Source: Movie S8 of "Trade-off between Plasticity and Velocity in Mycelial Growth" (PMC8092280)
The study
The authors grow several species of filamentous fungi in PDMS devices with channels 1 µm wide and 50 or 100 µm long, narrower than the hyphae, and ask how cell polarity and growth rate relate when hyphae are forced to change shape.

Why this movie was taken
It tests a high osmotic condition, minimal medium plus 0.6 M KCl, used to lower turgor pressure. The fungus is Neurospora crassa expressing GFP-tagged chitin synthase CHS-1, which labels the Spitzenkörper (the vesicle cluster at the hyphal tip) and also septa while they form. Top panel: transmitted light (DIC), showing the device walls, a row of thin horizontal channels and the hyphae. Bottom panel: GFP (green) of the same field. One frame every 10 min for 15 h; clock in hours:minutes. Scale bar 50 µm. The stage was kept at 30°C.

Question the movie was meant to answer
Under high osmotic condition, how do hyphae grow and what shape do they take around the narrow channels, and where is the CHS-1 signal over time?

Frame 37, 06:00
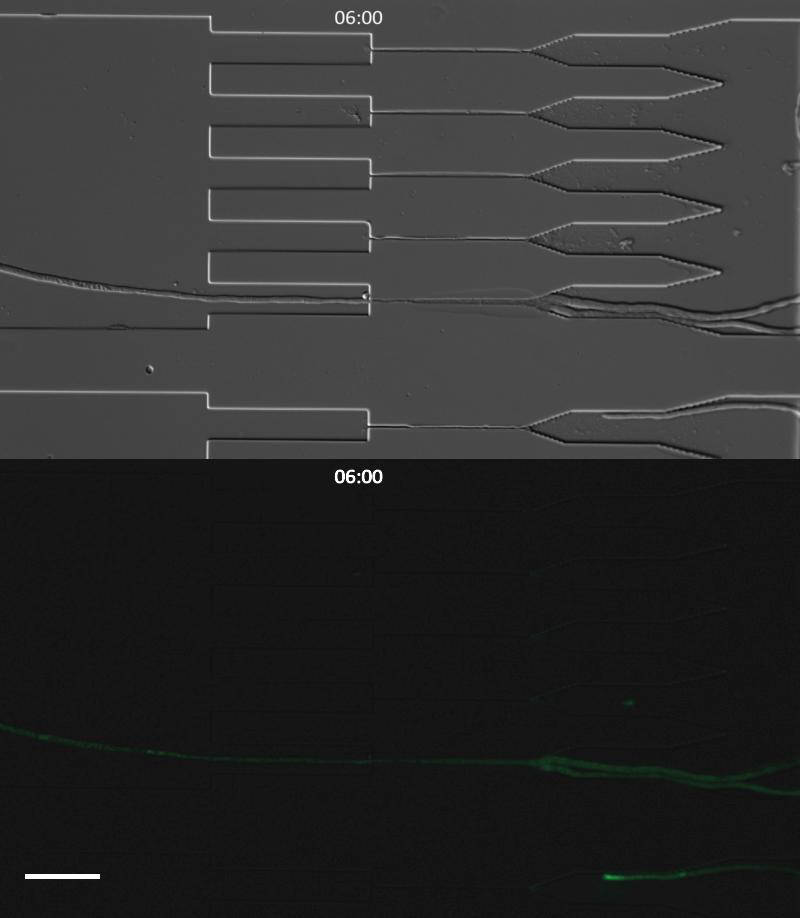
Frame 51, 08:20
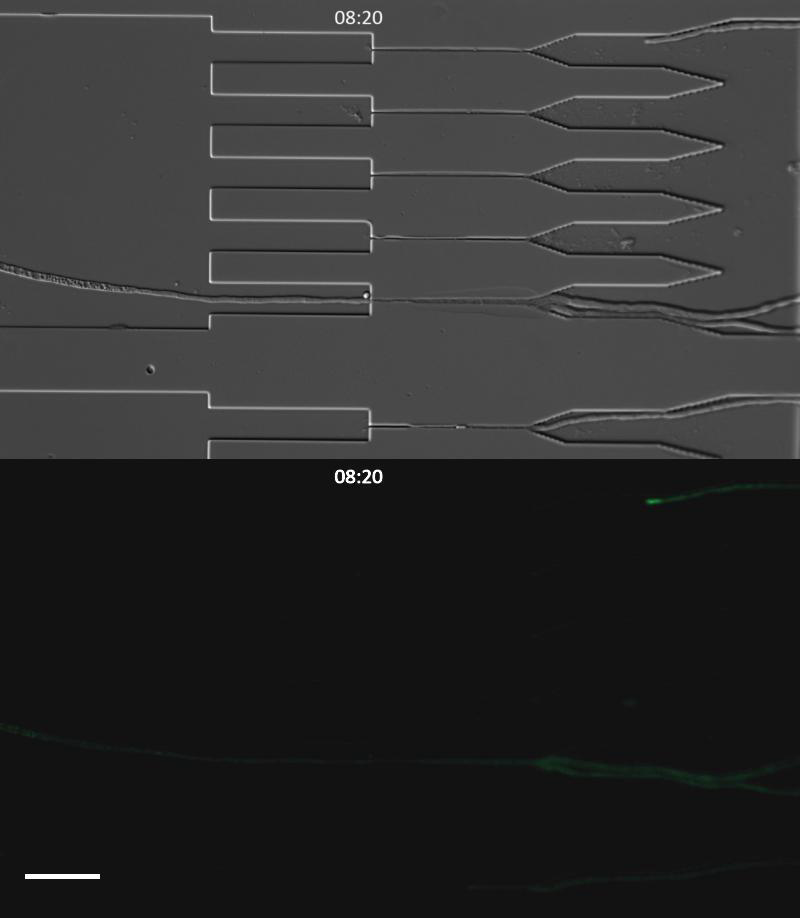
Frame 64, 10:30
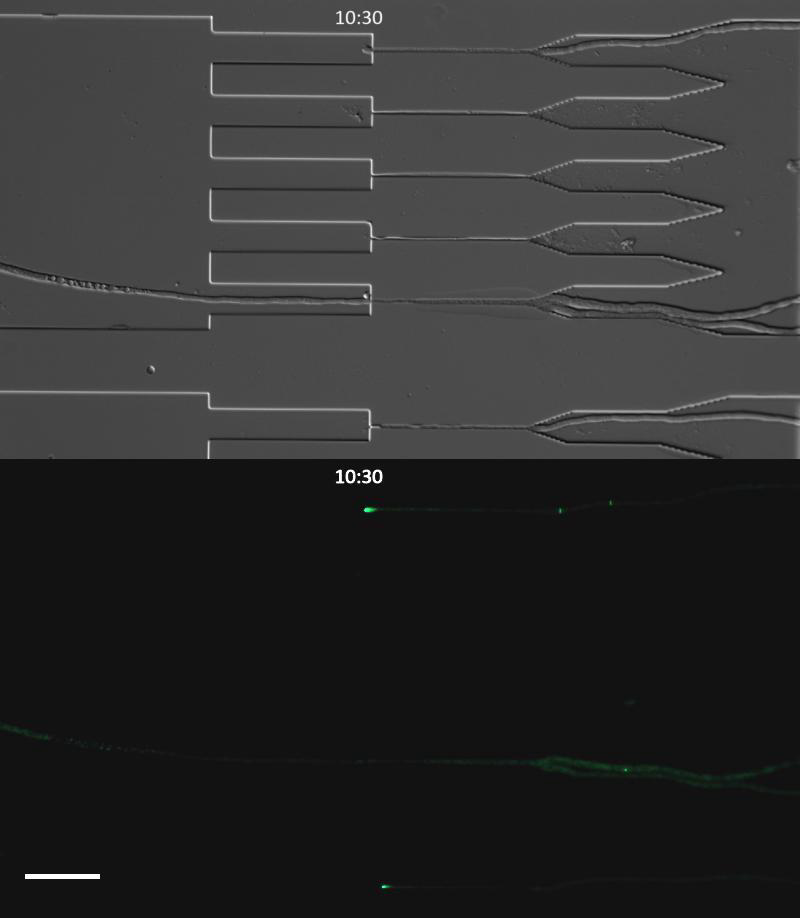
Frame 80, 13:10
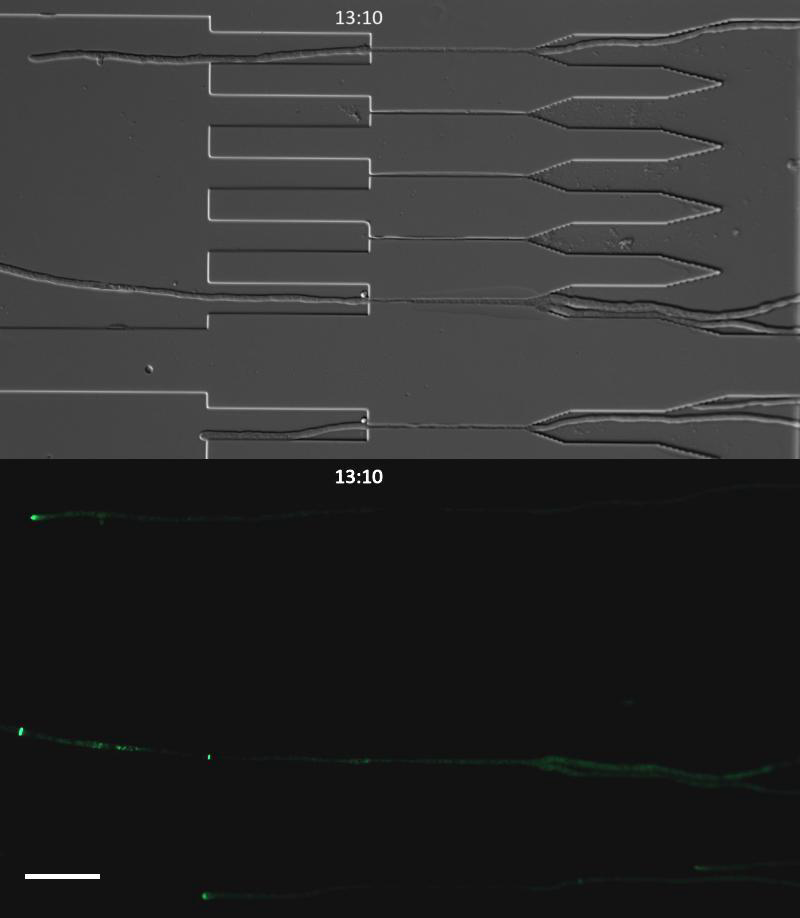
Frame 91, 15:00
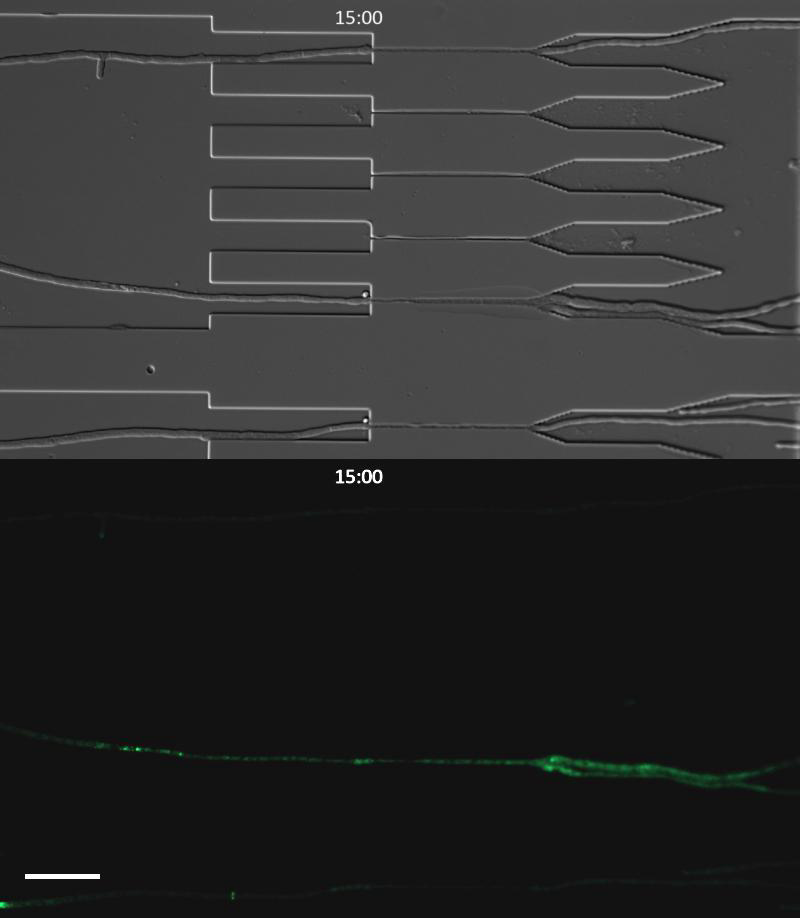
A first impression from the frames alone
A compact CHS-1 patch starts at an old septum and travels backward into the vacuolated compartment. Seen: a CHS-1 patch forms at the earlier septum by 11:00 and moves about 45 µm toward the channel from 11:30 to 12:20, staying compact at first. That is about 0.9 µm/min, within the range of slow tip growth here and opposite to the tube's original direction. Established: intrahyphal hyphae can grow from septa into dead or ageing compartments. Inference: a septal plug is repolarised into a tip with its own Spitzenkörper. Backward cytoplasmic flow or a moving organelle cluster remains possible.

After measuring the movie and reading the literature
Fungal growth tip heads backward inside old tube
In one salt-stressed Neurospora hypha, a bright growth-tip marker formed at an old cross-wall and advanced about 50 µm back through a degenerating compartment, after which a new cross-wall formed behind it, as expected if the fungus was regrowing inside its own tube.

A fungal hypha is a tube divided by perforated cross-walls. If a compartment fails, a living neighbour can grow inside the old tube (known). The first reader suggested that this happened here, in reverse.

What cannot be tested comes first. There are no wall, membrane or viability dyes, no inner wall is resolved, and an automatic search for a moving DIC front failed. The claim rests on one backward patch, in one of three hyphae. None of about ten septal bands in the two other hyphae moved, although most were watched for less time. Four other movies gave no repeat; none used KCl.

The motion itself is clear. A septum formed about 210 µm past the channel exit, seen as a CHS-1 band from frame 20. In frames 52-66 the channel-side compartment was vacuolated, dim in GFP, with fixed specks. At frame 67 a CHS-1 patch appeared at the old septum, crept, then advanced at about 0.85 µm/min, about 50 µm in total.

The reader's refutation test was co-movement of particles. Up to frame 72 the puncta ahead stayed within 1 px per frame while the patch moved 17 px; the method recovers imposed shifts. From frame 72 to 75 they shift 1-5 px at weaker correlation, so pushing or flow near the front is possible. Later a transverse CHS-1 band formed at x=59, in the newly entered stretch. That favours living, septating cytoplasm there (inference).

Some measurements go against a simple story. Vacuole texture fell along the whole compartment in frames 64-70, before the patch arrived. Either the compartment collapsed first, or it was recovering, as it had by frame 40. Pressure-driven bulging and refilling therefore remain open. I put intrahyphal growth at 75%; plugging, death and conversion of a plug into a tip are untested.

Two forward-moving patches occur in the same hypha. The one of frames 71-80 suggests entry from both ends, but it moved only about 12 µm with little GFP behind it, so I give that reading 0.3. The one of frames 28-36 is not claimed.

The paper passages, Fig. 2, Fig. 4, Table S1 and the visible panels of Fig. S1 do not report this; panel S1J could not be displayed. The nearest paper opened is PMC4576100. A likely closer one, PMC5610538, was unavailable. What is left as new is a single live track of a tip marker running back toward the base.

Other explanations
1. Bulk flow or refilling through a reopened septum, about 12%. For: the DIC texture fell ahead of the patch; GFP ahead shifts 1-5 px in frames 72-75; the compartment had recovered once before. Against: puncta stationary to frame 72 while the patch moved 17 px. 2. Membrane bulge or septal plug pushed by a pressure difference without wall growth, about 8%. For: vacuole collapse just before, acceleration, possible pushing of residue. Against: strong chitin synthase apex, later septum-like band at x=59; no dye to exclude it. 3. Moving organelle or vesicle cluster in shared cytoplasm, about 4%. Against: septal origin, GFP step across the septum, band behind. 4. Drift, focus or display artefact, 1% or less: septal bands stay put after registration; block compression affects shape, not a 50 µm path.

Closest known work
Nearest opened: PMC4576100 (passages), A. fumigatus in microfluidic chambers; after caspofungin-induced tip lysis, septa form and hyphae grow within dead cells. Same: regrowth inside a failed stretch of the same hypha, live imaging. Different: species, drug-induced lysis; the passages read give no moving tip marker and no direction. It also states that intrahyphal hyphae were proposed to aid survival of stress in other fungi. PMC5567307 (passages): intrahyphal hyphae by electron microscopy in a Cryphonectria wall-signalling mutant. PMC5610538 (not available; title only): regenerative intrahyphal growth with glucan synthase dynamics in A. fumigatus; probably closer, unread. PMC4011870 (abstract only): CHS-1 at N. crassa septa. Left as new: one Spitzenkörper-marker track directed back toward the hypha's base, in N. crassa with KCl.

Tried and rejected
First centreline left the hypha; a check discarded, redone in a check. First S5 rows misplaced, redone. S3 nuclei entering an emptied stretch (segment 3, x528) show no identifiable inner tip; not counted. The forward patch of frames 28-36 is no longer offered as intrahyphal growth: DIC shifts ahead of it are inconsistent (r mostly 0.4-0.7) and the compartment cleared by frame 40 beyond where that patch stopped. My earlier statement that smooth cytoplasm replaces vacuoles as the patch passes is withdrawn, since smoothing began earlier. DIC shifts ahead of the backward patch are mostly 0 or ±1 px, with outliers of -11 (65-66) and 9 (74-75); the featureless control stretch also gave up to 5 px, so DIC shifts are weak evidence.

